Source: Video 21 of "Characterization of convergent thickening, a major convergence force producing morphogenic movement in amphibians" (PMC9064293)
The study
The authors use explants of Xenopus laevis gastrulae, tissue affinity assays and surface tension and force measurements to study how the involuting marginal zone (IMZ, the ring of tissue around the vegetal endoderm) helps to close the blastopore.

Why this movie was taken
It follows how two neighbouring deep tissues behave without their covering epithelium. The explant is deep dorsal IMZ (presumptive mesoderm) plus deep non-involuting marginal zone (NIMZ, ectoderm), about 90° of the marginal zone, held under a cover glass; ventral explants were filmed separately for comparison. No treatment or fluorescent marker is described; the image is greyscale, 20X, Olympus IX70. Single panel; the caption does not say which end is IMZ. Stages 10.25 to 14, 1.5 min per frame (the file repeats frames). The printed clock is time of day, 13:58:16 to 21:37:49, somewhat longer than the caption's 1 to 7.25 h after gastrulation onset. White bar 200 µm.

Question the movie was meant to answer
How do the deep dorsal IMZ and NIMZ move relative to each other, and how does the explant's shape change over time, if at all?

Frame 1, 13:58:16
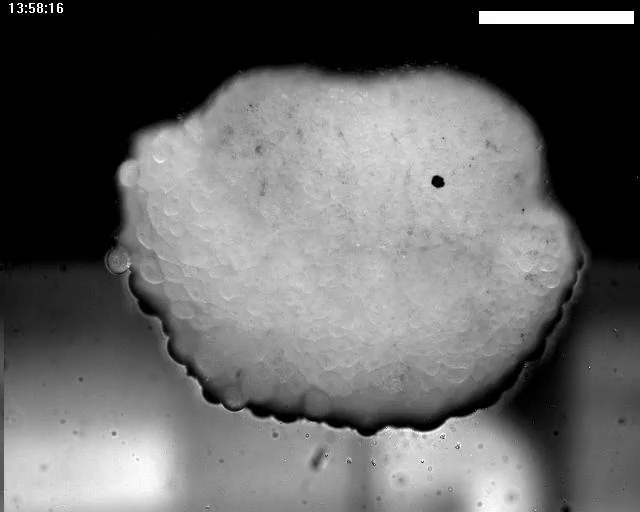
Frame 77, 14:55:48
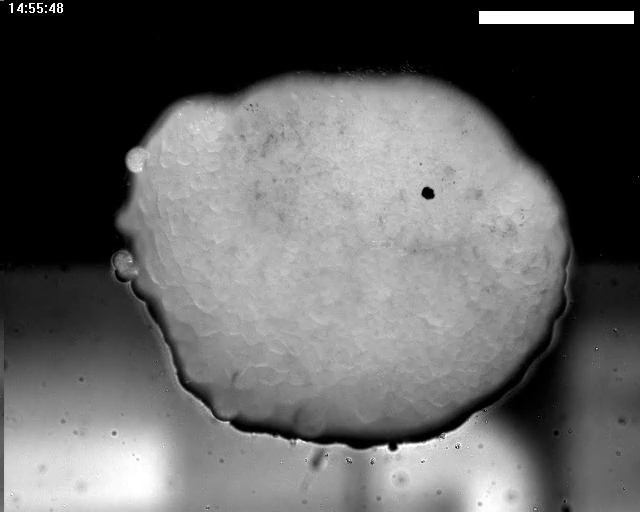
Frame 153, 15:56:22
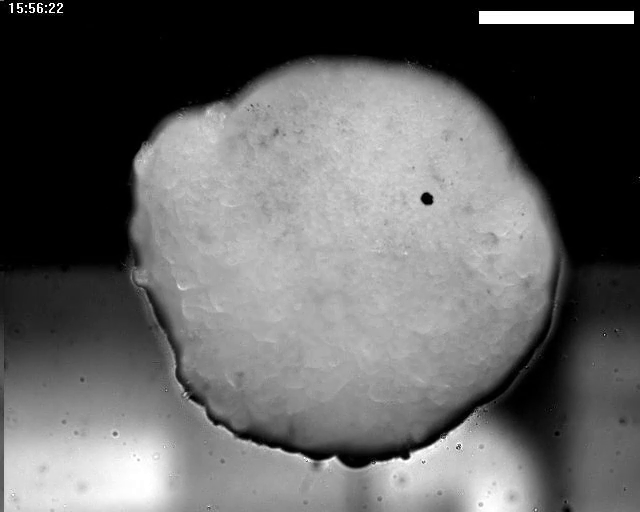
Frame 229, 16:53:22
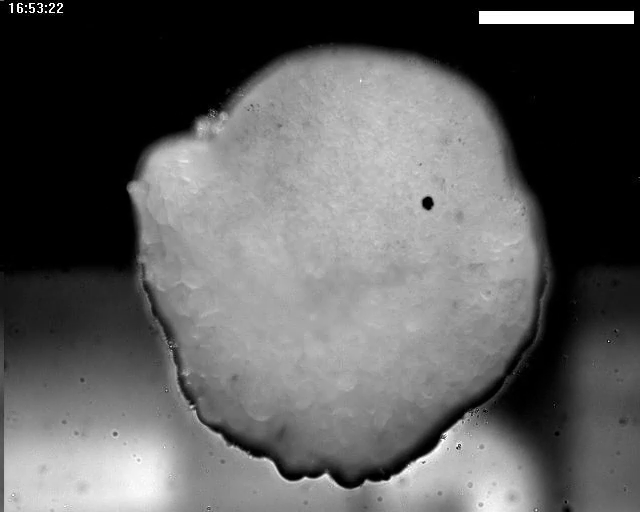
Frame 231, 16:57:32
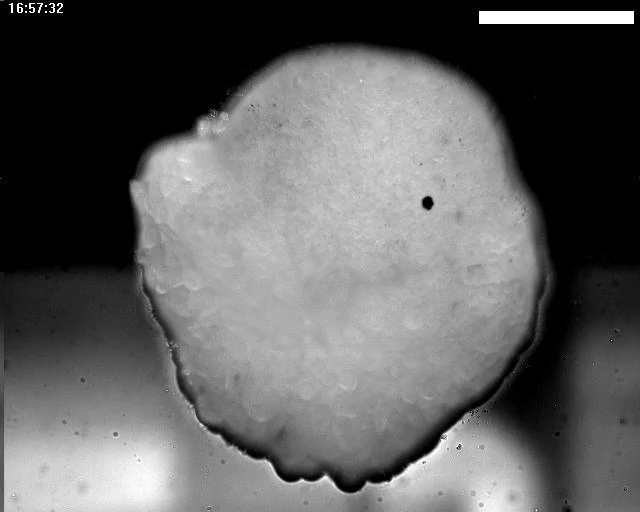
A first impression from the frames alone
Lobe surface contracts locally during the first hour, before the explant narrows. Seen in the sheets: two diffuse pigment patches and a small fleck around the dark spot crowd toward it. The clearest patch goes from roughly 85 µm to 40 µm away, and the fleck from roughly 55 to 40 µm (my estimates). The patch also ends farther from the outline, while overall width and length hardly change. The notes record only the spot's own drift of about 15 µm. Inference: surface cells may be leaving the visible face or packing into depth, as in thickening. Alternatively, tissue may roll in from the edge as the coarse shoulder advances and compresses the lobe. If so, the early phase includes strong internal flow as well as flank spreading, and its convergence could be hidden in thickness.

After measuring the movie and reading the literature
Ectoderm face shrinks on one flank in one explant
In one dorsal frog explant, during the first hour when mesoderm is known to climb around naked ectoderm, tissue moves in from the ectoderm's edge on one of its two flanks and the visible face there shrinks by about a quarter to 60%; the cause and where the tissue goes were not tested.

What could not be tested comes first: this greyscale movie has no depth, there is one naked dorsal explant, and no naked ectoderm without mesoderm is listed. Cause and destination of the lost surface are therefore untested, and the check on the other flank came out against a general rule.

The reader's observation is real. From frame 1 to 77, 4 of 4 marks on the right of the ectoderm (NIMZ) lobe approach the dark spot; the two pigment patches go from 83 to 43 µm and from 103 to 62 µm and can be followed by eye. Triangles between marks lose about 60%; texture tracking over the wider flank gives 23 to 38%. The left flank does not contract (+2 to +12%), so 1 of 2 flanks shows it. Drift or focus would hardly do that, but the spot lags its surroundings by several µm and automatic static-mark tracking failed.

The reader offered loss into depth or rolling in from the edge. Movement in from the edge is seen: a rim fleck goes from 11 to 41 µm inside an outline that itself retreats. That some face area is also lost is inferred, because rolling alone should spread marks in projection. The claim that overall shape hardly changes is wrong locally: the upper right edge retreats about 41 µm.

The timing fits the authors' engulfment phase, drawn in Figure 5 supplement 2F. Patch A stops by frames 61-77, just before their reversal at 15:00, and flank strain afterwards is +9%. But patch B goes on approaching to frame 229, and the upper fleck partly moves back out, so the stop is not clean. The left shoulder also advances without contraction beside it.

Ventral movies split 1 of 2. In Video 17 all 18 NIMZ region-windows contract by 12-45% per half hour, though mesoderm contracts too in the first two. In Video 16, 0 of 3 regions contract in the first hour, and 2 of 3 by 18% in frames 77-153. Engulfment and face contraction are thus not tightly linked, and rounding of cut ectoderm is a serious rival.

The paper reports engulfment and reversal but no flow on the ectoderm face; its covered ectoderm sandwiches converge slowly and do not thicken. What is left as new is a measured, one-sided detail of a known movement in one explant, of modest interest. Confocal depth series with and without mesoderm would decide.

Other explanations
1. Rounding up or surface minimisation of cut naked ectoderm, independent of IMZ (about 30%). For: Video 17 contracts across left, middle and right NIMZ; the paper says NIMZ sandwiches slowly circularise; the lobe's flat upper right corner rounds off here. Against: one flank only; 0 of 3 regions in the first hour of Video 16.
2. Contraction of a remnant of pigmented epithelium (about 10%). For: pigmented patches; an epithelial remnant is noted in the Video 17 caption. Against: the paper finds epithelium spreads on NIMZ; no remnant border was seen.
3. Artefact of glass slip, drift, focus or tracking (about 10%). For: static-mark tracking failed and the spot lags its surroundings. Against: outside debris fixed by eye, 4 of 4 marks agree, left flank near zero by the same method.
Engulfment and rounding may act together.

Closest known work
Nearest, opened: PMC9064293, the source. Same movie, engulfment and reversal. Left as new: only a measurement of contraction on the NIMZ face of one flank, with rim tissue moving onto it; the paper gives IMZ movement and outlines.
PMC5896886 (opened by passages): cells leave the surface during convergent thickening, but of IMZ in sandwich explants.
PMC7815211 (opened by passages): ectoderm compact with high tension, mesoderm spreads; engulfment in cell doublets; no tissue surface strain in the passages read.
PMC4865533 (not opened, listing only): deep cells intercalate toward the outer layer, the opposite sense.
PMC6994656 (not opened, listing only): naked aggregates rebuild an epithelium; no contraction in the listing.

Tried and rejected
Texture scale as a proxy for cell size: no usable answer (pixel-scale in Video 17; the dark spot contaminated the box in Video 21).
Watching cells at the Video 17 sink: no cell was clearly seen leaving.
Static-mark tracking: scores 0.58-0.68, and one track followed the moving edge.
Patch contrast as a sign of sinking: A 0.26 to 0.18, B unchanged near 0.25; not interpreted.
A first combined script gave no output, rerun in parts.
Video 17 values of a check used whole-pixel rounding; a check is used instead.
My first weighting of engulfment as cause (75%) and the statement that the face does not re-expand were too strong and are withdrawn.

